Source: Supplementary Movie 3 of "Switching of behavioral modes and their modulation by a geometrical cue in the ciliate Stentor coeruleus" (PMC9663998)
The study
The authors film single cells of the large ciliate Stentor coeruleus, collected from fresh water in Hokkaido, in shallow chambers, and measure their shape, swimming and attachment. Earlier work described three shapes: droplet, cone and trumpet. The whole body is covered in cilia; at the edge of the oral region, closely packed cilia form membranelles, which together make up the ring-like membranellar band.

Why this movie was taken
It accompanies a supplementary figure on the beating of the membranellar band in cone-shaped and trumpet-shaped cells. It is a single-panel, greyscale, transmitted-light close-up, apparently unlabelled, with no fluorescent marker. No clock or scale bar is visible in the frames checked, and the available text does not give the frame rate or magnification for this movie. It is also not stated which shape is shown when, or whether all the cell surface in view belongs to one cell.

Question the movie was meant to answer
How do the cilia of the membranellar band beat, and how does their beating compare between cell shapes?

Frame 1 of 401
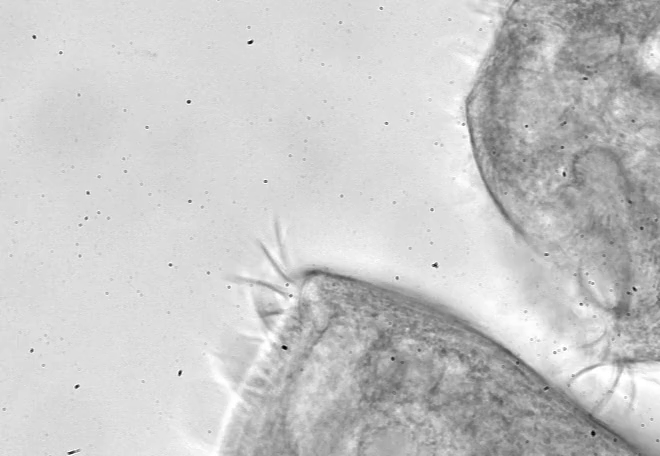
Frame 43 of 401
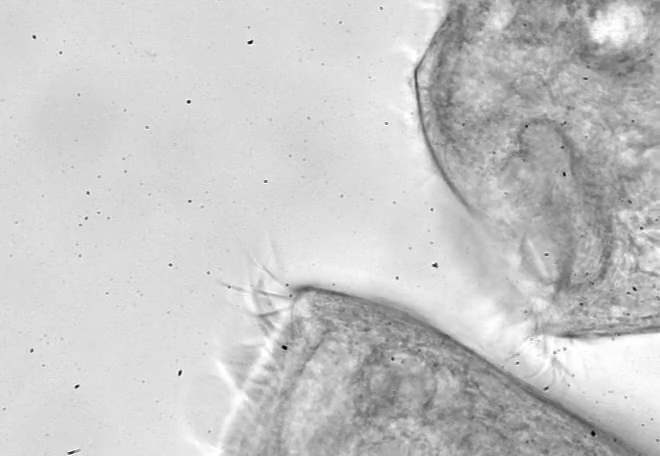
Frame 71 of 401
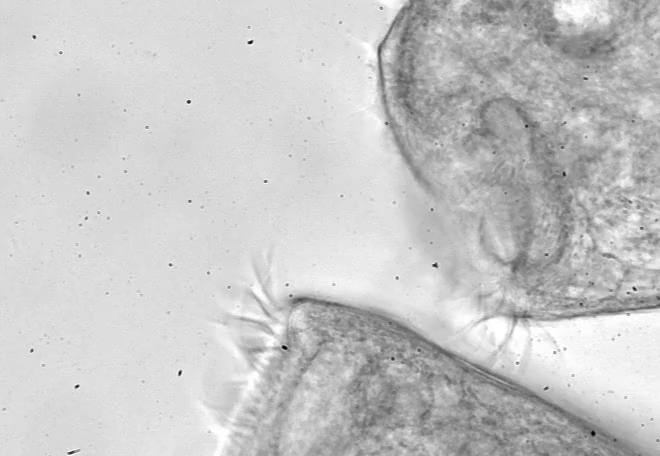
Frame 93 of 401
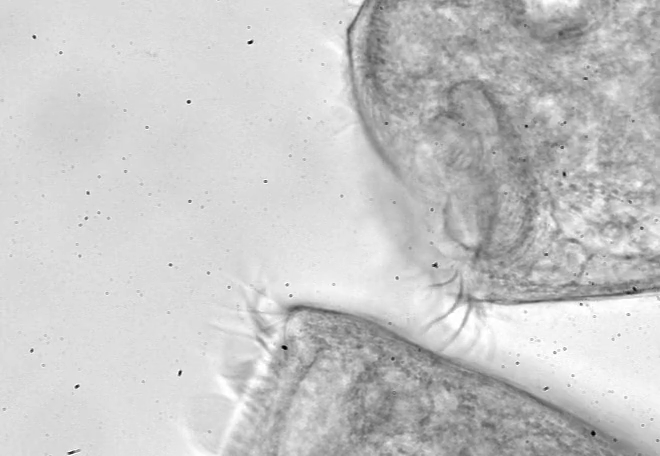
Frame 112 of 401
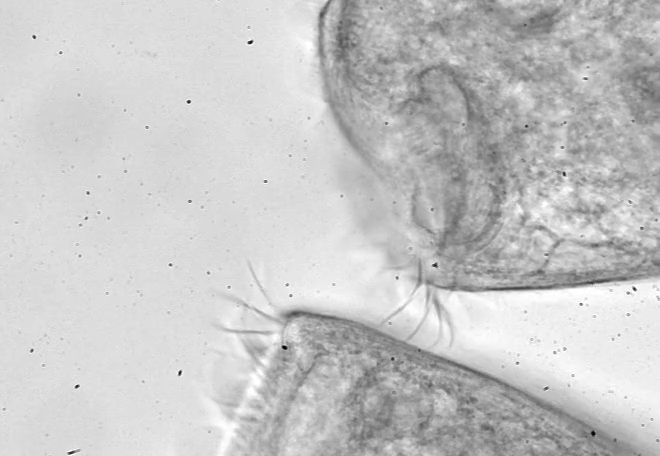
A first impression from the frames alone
Two membranellar bands in one field appear to cycle at different rates. Seen: the lower corner repeats its straight-spike and fan stages about every 57-62 frames. The upper tip's flank-side bunching recurs near frames 25, 108, 196 and 281, about every 80-90 frames. Temperature, medium and frame rate are shared, so the recording cannot explain the difference. Inference: it could come from shape, attachment, individual physiology, or load on a moving band. A third option is an apparent shift: if the cell rolls, the band turns past the cell edge in the direction the wave travels and the cycle at the visible edge is stretched. The bunching criterion is looser than following one plate.

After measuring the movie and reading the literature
Swimming Stentor's mouth cilia seem slower than neighbour's
In one high-speed film of two Stentor cells, the mouth-cilia pattern at the visible edge of the one swimmer seems to repeat more slowly than that of its one near-stationary trumpet-shaped neighbour, as the authors already report, but the swimmer is probably also rolling, so its true beat rate was not measured here.

Three limits come first. No single plate in the swimming cell could be followed through recovery, so the reader's decisive test could not be done. The speed and direction of that cell's roll were not measured. And its cycle, seen for only about two and a half rounds, is not statistically secure alone: 53 of 200 random-walk surrogates fitted as well.

The film shows two Stentor cells, one of each shape: an upper one gliding left at about 2 pixels per frame and a nearly stationary lower one. After removing static dust and following each oral corner, I fitted a period to the slow change in ciliary density. The lower corner gives 59 frames, four of four sectors between 56 and 61. The upper corner gives 78, five of six sectors between 72 and 97, and eight of eight re-runs give 78-89. The curled-fan stage returns every 88-94 frames by eye. A slower edge pattern in the upper cell is therefore likely, but its length is uncertain.

The cells share camera, water and temperature, so recording cannot create a difference. Rolling could. In the upper cell, texture is lost from focus faster near the flank than further in, although not in a perfectly smooth trend, while four of four patches in the lower cell persist. I infer a roll. If the band turns against the travelling wave, the edge cycle is stretched; with the wave, it is shortened. The reader gave this the wrong way round. Neighbouring plates follow one another at similar intervals in both cells, about 10-12 and 13 frames, so equal true beating is not excluded. Apparent root drift was useless, because the stationary cell shows it too.

The difference is already published. Supplementary Figure 11 labels these cells cone and trumpet and gives about 15 and 30 Hz at 2,000 frames per second. At that rate my edge cycles are about 22-26 and 34 Hz. Absolute values need care: the implied swimming speed, about 2.1 mm/s on an estimated scale, exceeds the roughly 0.9 and 1.3 mm/s I read for two cells in Figure 1B. The nearest other paper opened reports 16.1 and 20.8 Hz in two Stentor.

The other two films are too coarse to test this. With one cell of each shape, shape, attachment, load and individual variation cannot be separated. What remains new is only a caution that the swimmer appears to roll and that its edge cycle does not match 15 Hz.

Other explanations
1) Rolling alone (about 0.25). For: texture loss near the flank; similar neighbour-to-neighbour delays. Against: the authors report slower cone beating and different strokes, 130 against 70 degrees, without a stated roll correction. Direction not measured, so it could also act the other way. 2) Noise, tracking wander or too few cycles (about 0.15). For: 53 of 200 surrogates, weak self-similarity. Against: eight of eight re-runs stay at 78-89, and the wander control did not produce an 80-frame cycle. 3) Interaction as the cells pass. Against, for the lower cell: 59 and 60 frames in the two halves. The upper halves gave 78 and 79, too short to be decisive. 4) Shape, attachment, load or individual physiology: inseparable with one cell of each. 5) Frame rate, temperature, medium: cannot cause a difference within shared frames.

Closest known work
PMC9663998 (source; passages read, checks, and supplement): same two cells and same claim, cone slower than trumpet. Different: cone value and no stated rolling correction. PMC7017328 (Wan et al.; passages read): nearest other paper, Stentor membranellar band at 16.1 and 20.8 Hz in one control and one regenerating cell, wave speeds 0.58 and 0.57 mm/s; no swimming-against-attached beat comparison in the passages read. PMC12854670 (passages read): feeding of sessile and motile ciliates; no Stentor beat rates in the passages read. Left as new: only the caution that the swimmer appears to roll and that its edge cycle does not match 15 Hz.

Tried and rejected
Following one upper plate through a whole beat: the power stroke shows for about 40-48 frames by eye, then the plate is lost. Drift of plate roots as a measure of roll: upper roots appear to move about 0.3-0.5 px/frame, but roots in the near-stationary lower cell appear to move similarly, by eye, so it was rejected. Plate-to-plate intervals: they count neighbours, not beats. Statistical support for the upper period from random-walk surrogates: came out against, 53 of 200. Early tracks locked on to dust or drifted and were replaced by dust subtraction plus manual correction.

